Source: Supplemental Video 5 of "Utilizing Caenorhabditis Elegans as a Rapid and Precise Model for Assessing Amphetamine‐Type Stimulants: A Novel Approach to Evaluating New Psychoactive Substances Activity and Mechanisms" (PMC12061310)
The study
The authors expose C. elegans to amphetamine-type stimulants, in liquid (swimming) or on agar (crawling), and compare how different compounds affect movement. Other experiments use mutants of dopamine and serotonin signalling.

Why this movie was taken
It is one of four crawling recordings, one per compound. Day-1 adult worms were transferred to an agar (NGM) plate containing 10 mM of drug and filmed continuously for 10 min; playback is 30x. The compound is unsure: the video legend says amphetamine (AMPH), but the main text cites this video number for methamphetamine (METH) or MDMA. The strain is not stated for the video (probably wild-type N2). Single panel, no fluorescent marker, whole round plate in view with worms as small dark lines; orange handwriting outside the plate is cut off. No untreated worms, clock or scale bar are shown.

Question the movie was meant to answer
How do the worms' posture and crawling behave over 10 min on the drug plate, and does this differ between worms?

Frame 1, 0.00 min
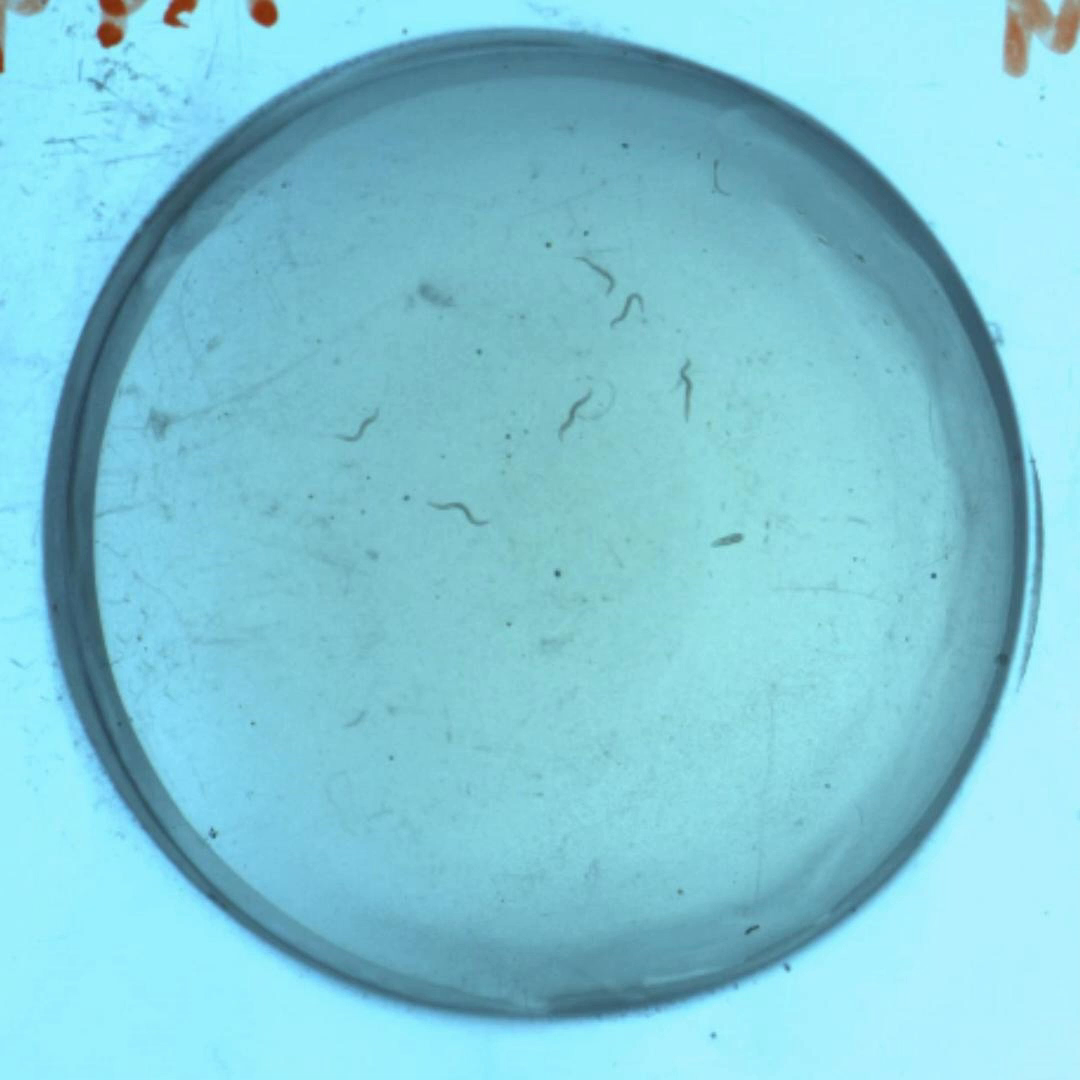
Each worm on this plate is a day-1 adult that crawls on its side by passing dorsoventral bends along its body. Cholinergic motor neurons contract body-wall muscle on one side while GABA neurons relax the opposite side, and stretch feedback helps propagate each bend so the body pushes against the agar. Dopamine and serotonin tune this circuit. In other work, dopamine released from mechanosensory neurons slows crawling, partly through DOP-3 receptors on motor neurons, and amphetamine raises extracellular dopamine by acting on the transporter DAT-1, among other targets. The experiment asks whether 10 mM of an amphetamine-type drug, entering through the cuticle or mouth, disturbs posture and propulsion over 10 min.

In this opening view at least six worms, mostly in the upper central plate, hold shallow S-shaped or hooked bodies. Alternating bends along one body suggest that dorsal and ventral muscles are still being activated in opposition, with no general coiling or rigid straightening. One worm is nearly straight behind a kinked end, and another is sharply hooked, perhaps turning; both could be ordinary variation. A short, thick spindle apart from them may be a tightly folded worm or debris, and a thin curved line near the rim is also uncertain. One frame cannot show speed, or how long these worms have been on the drug. They already lie on the drug agar, so this is not a drug-free baseline.

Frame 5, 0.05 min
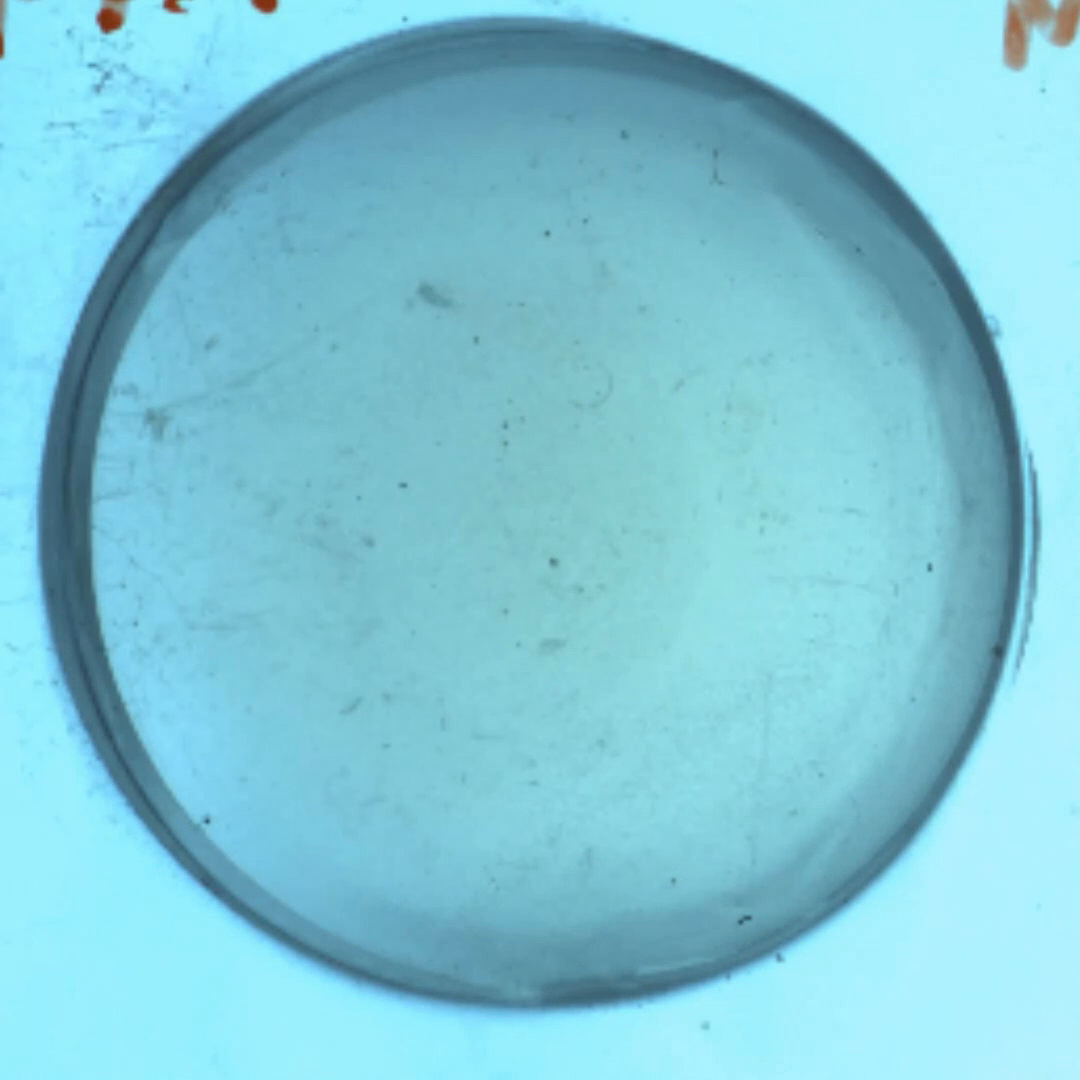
The worms did not crawl away here: all six clear animals vanish in a single step while the plate's specks and scratches remain. In other work adult worms crawl at a few tenths of a millimetre per second, so a second or so carries them less than about a body length, and no neural or drug response could clear the agar at once. Most likely the recording cuts to the same plate before the worms were placed on it, or the opening view was a still from another time; the small shift of the whole plate fits a cut.

The worms' unchanged posture just before the jump could reflect a repeated still, so it says nothing about paralysis, and those postures cannot be dated relative to exposure. The thick spindle vanished too, so it was not a fixed plate mark and may have been a folded worm. The thin line near the rim persists at least partly, favouring a mark.

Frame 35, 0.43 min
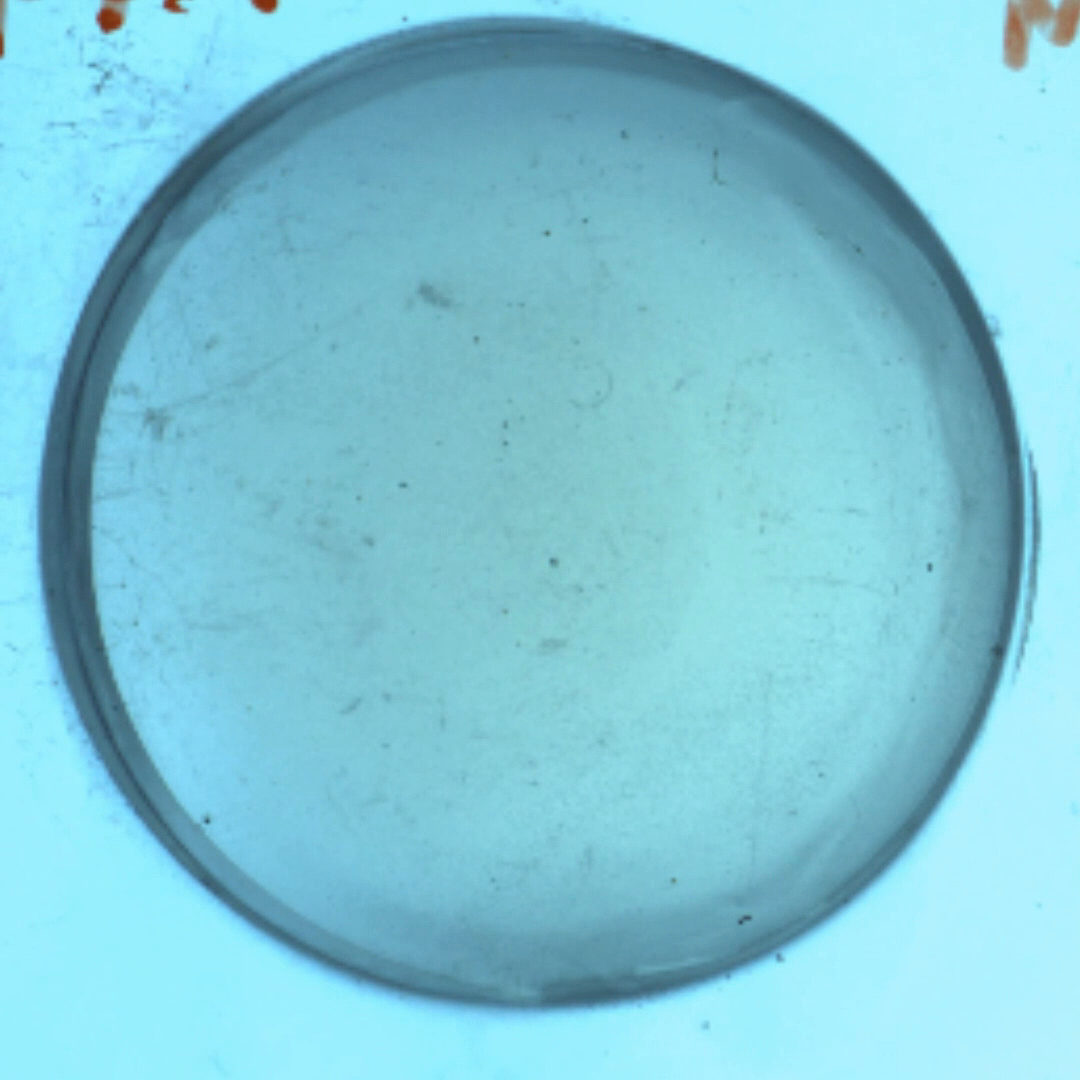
No worm can be identified crawling on the agar during this interval of about 23 seconds, so there is no posture or propulsion to read. The specks and scratches keep their places, and the faint differences among them are no larger than frame-to-frame flicker. In other work an adult crawling freely would cover several body lengths in this time, so animals as distinct as those in the opening view should have shown a changing position.

Paralysis does not explain the absence either: a worm whose muscles were held contracted or relaxed by the drug would stop moving, but its body would still lie on the agar. The continued emptiness supports the idea that this footage precedes worm placement, although animals hidden in the dark rim cannot be excluded. If so, worm exposure has probably not begun in this footage, and elapsed movie time should not yet be treated as time on drug.

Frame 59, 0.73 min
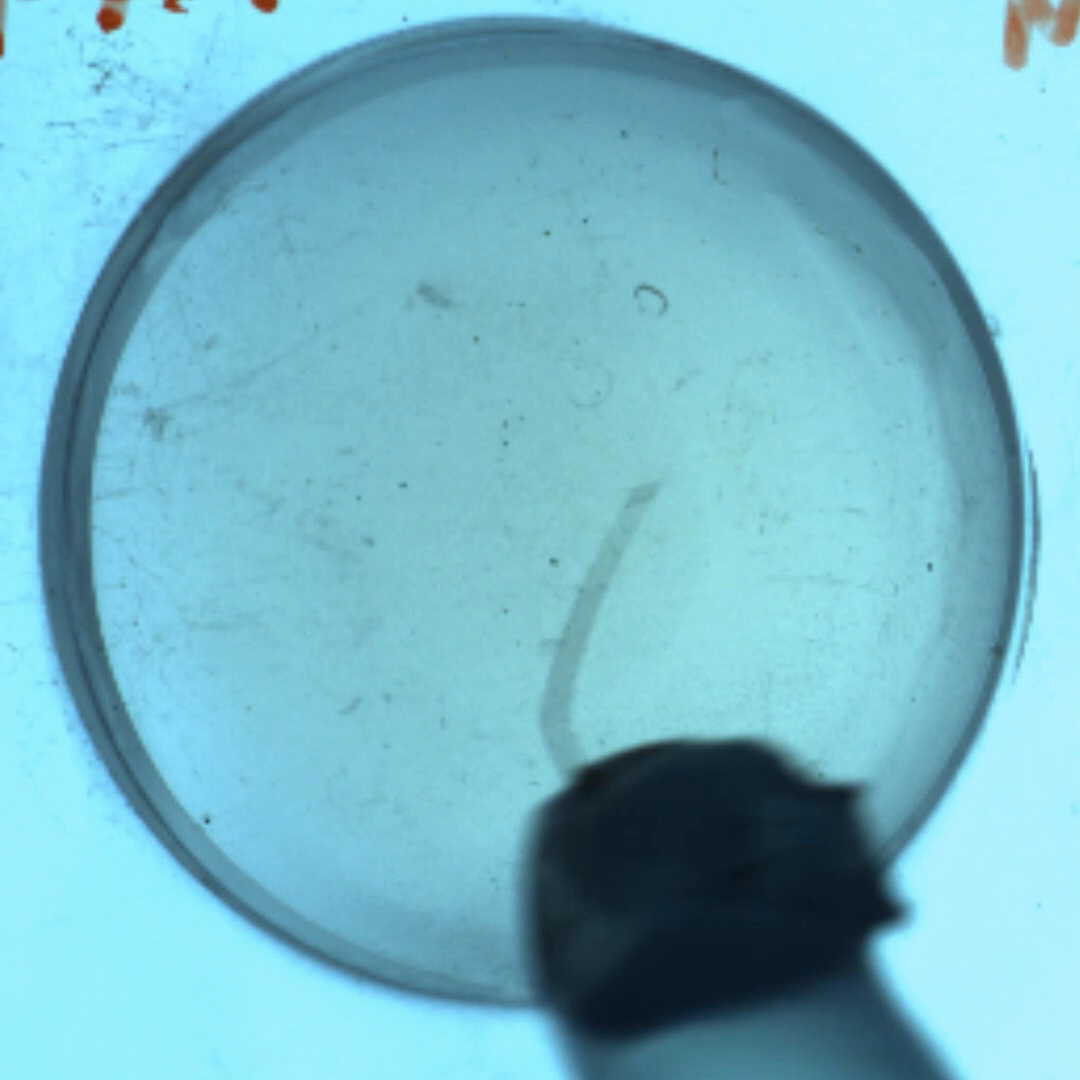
The first worm is now on the drug agar, and it bends deeply without crawling away. A wire pick reaches the agar by about 0.45 min, and a single worm lies there by 0.50 min, which confirms that the earlier empty footage preceded placement. Its exposure therefore starts about half a minute into the movie, and worms added later will each have a later start.

The worm is not set down folded. It is first seen extended in a shallow S, hooks one end within about 3 s, folds tightly by 0.58 min, then opens into a C that persists with small changes for about 6 s. So its body-wall muscles are active and the fold is its own movement. It stays within about a body length: one side probably dominates, so alternating bends do not travel along the body to push it forward. Handling is the likeliest cause, since in other work touch triggers reversals and deep omega turns. A drug effect within 12 s is possible, but the cuticle slows entry. The pick's return, still blurred above the agar, suggests another transfer.

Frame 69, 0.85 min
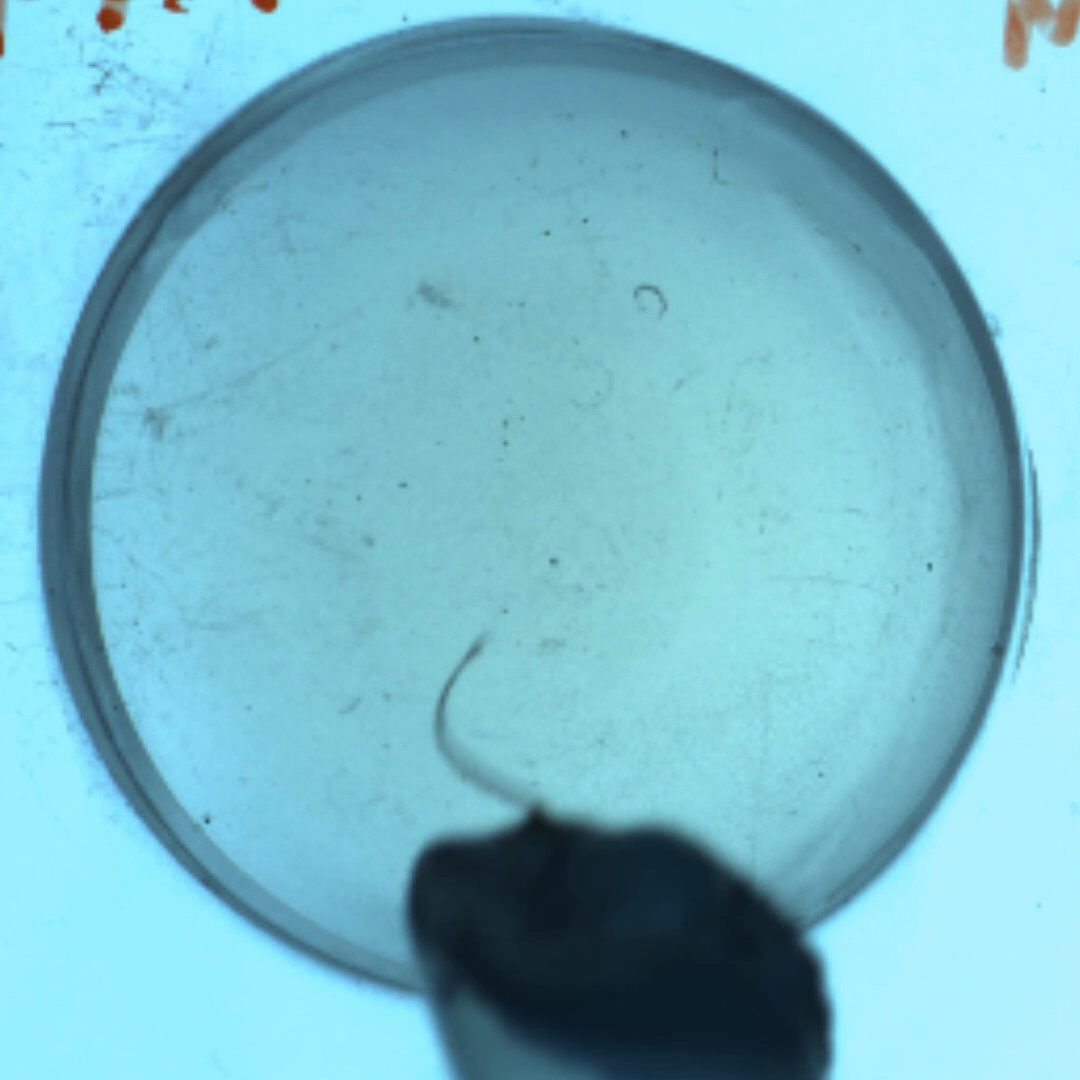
The first worm is now holding its bend rather than crawling. About 20 s after placement its body is still a C open on one side, in the same spot, with no clear change in curvature over these 7 s. The pick moves in and out meanwhile, so this is not a repeated still. A held C suggests that muscle tone stays biased to one side, or that the motor circuit has paused with the body resting in its last shape; stillness alone cannot separate the two, and small head movements would be missed.

This weakens my suggestion of an omega turn, which in other work finishes within a few seconds. A longer pause after handling remains possible. Early drug action is also possible, perhaps through sensory endings, but one worm without an untreated control cannot show it.

The pick's withdrawal left no second worm visible. Its tip is now sharper, so probably nearer the agar for another attempt.

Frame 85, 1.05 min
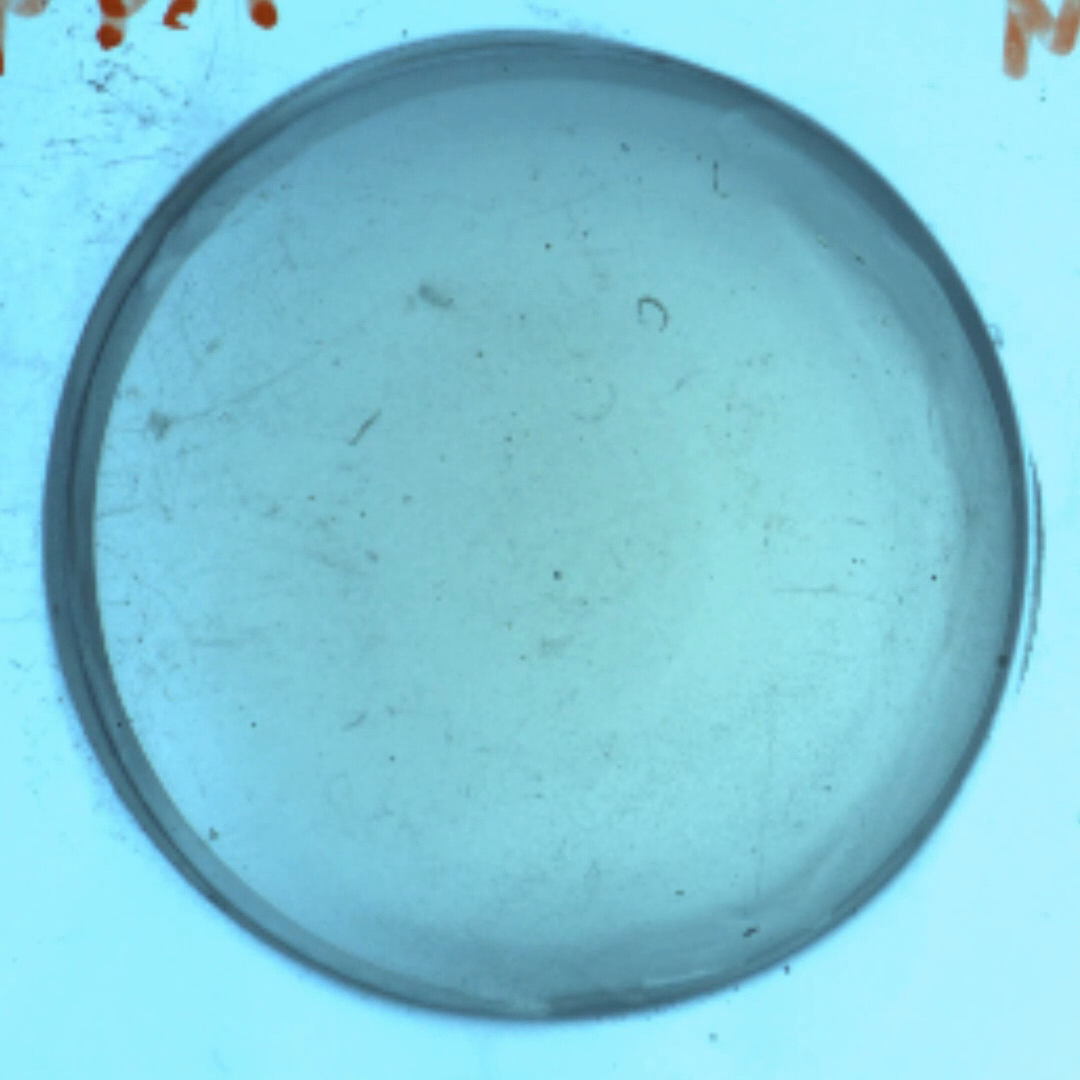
The first worm is still not crawling, about half a minute after placement. Its body remains a C in the same spot on the agar. The curl at its two ends shifts only slightly, and a fixed plate speck lies inside the C beside one end, so a small adjustment of muscle tone is possible but not certain. What is clear is that the bend stays on one side: either muscle activity remains biased, or the body rests passively in its last shape. A deep bend lasting this long is a poor fit to an ordinary omega turn, but handling and early drug action still cannot be separated.

A second worm joins it between 1.00 and 1.03 min, after the previous approach of the pick left none. It lies nearly straight with a slight kink, so its dorsal and ventral muscles are more evenly balanced than those of the first worm, which folded deeply within seconds of transfer. Posture just after handling thus differs between these two animals. One view cannot show whether the second is crawling, and its exposure starts roughly half a minute later than the first's.

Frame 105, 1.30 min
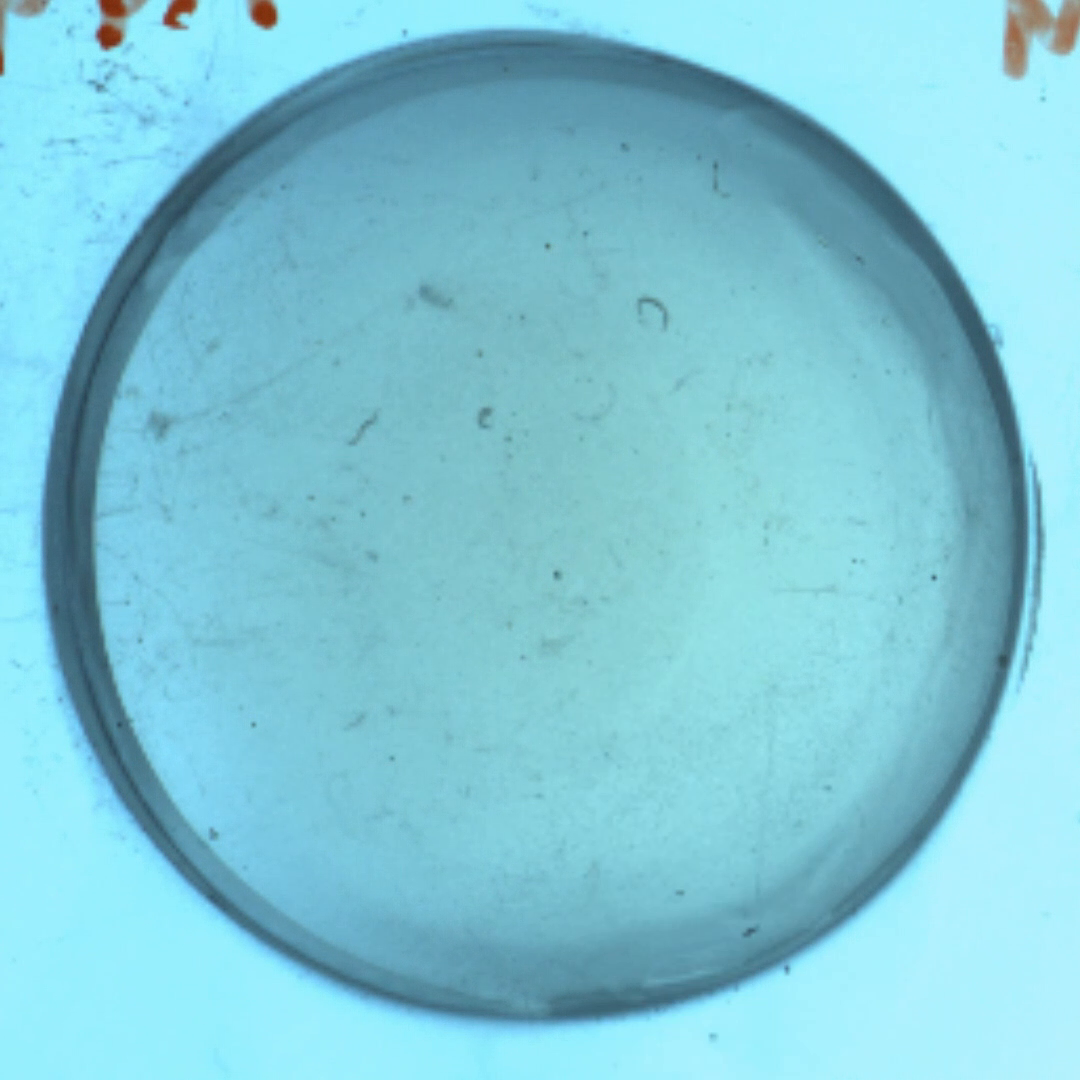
The second worm is bending but not crawling: over about 15 s its body goes from nearly straight with a kink to a shallow S in the same spot. Opposite bends along one body mean its dorsal and ventral muscles are still being activated in opposition, so it is not paralysed. With no displacement, those bends are probably not travelling along the body strongly or regularly enough to push it over the agar.

The first worm keeps its C about 45 s after placement, except that one arm straightens slightly, so a little muscle adjustment continues without opening the bend. A pause from handling becomes less convincing as this hold lengthens, and drug action somewhat more so, but there is no untreated worm to compare.

A third worm, left by the pick between 1.27 and 1.30 min, lies tightly hooked when first seen, whereas the first took a few seconds to hook. Deep one-sided bending has now followed two of three placements, which fits a response to touch, since drug entry has barely begun.

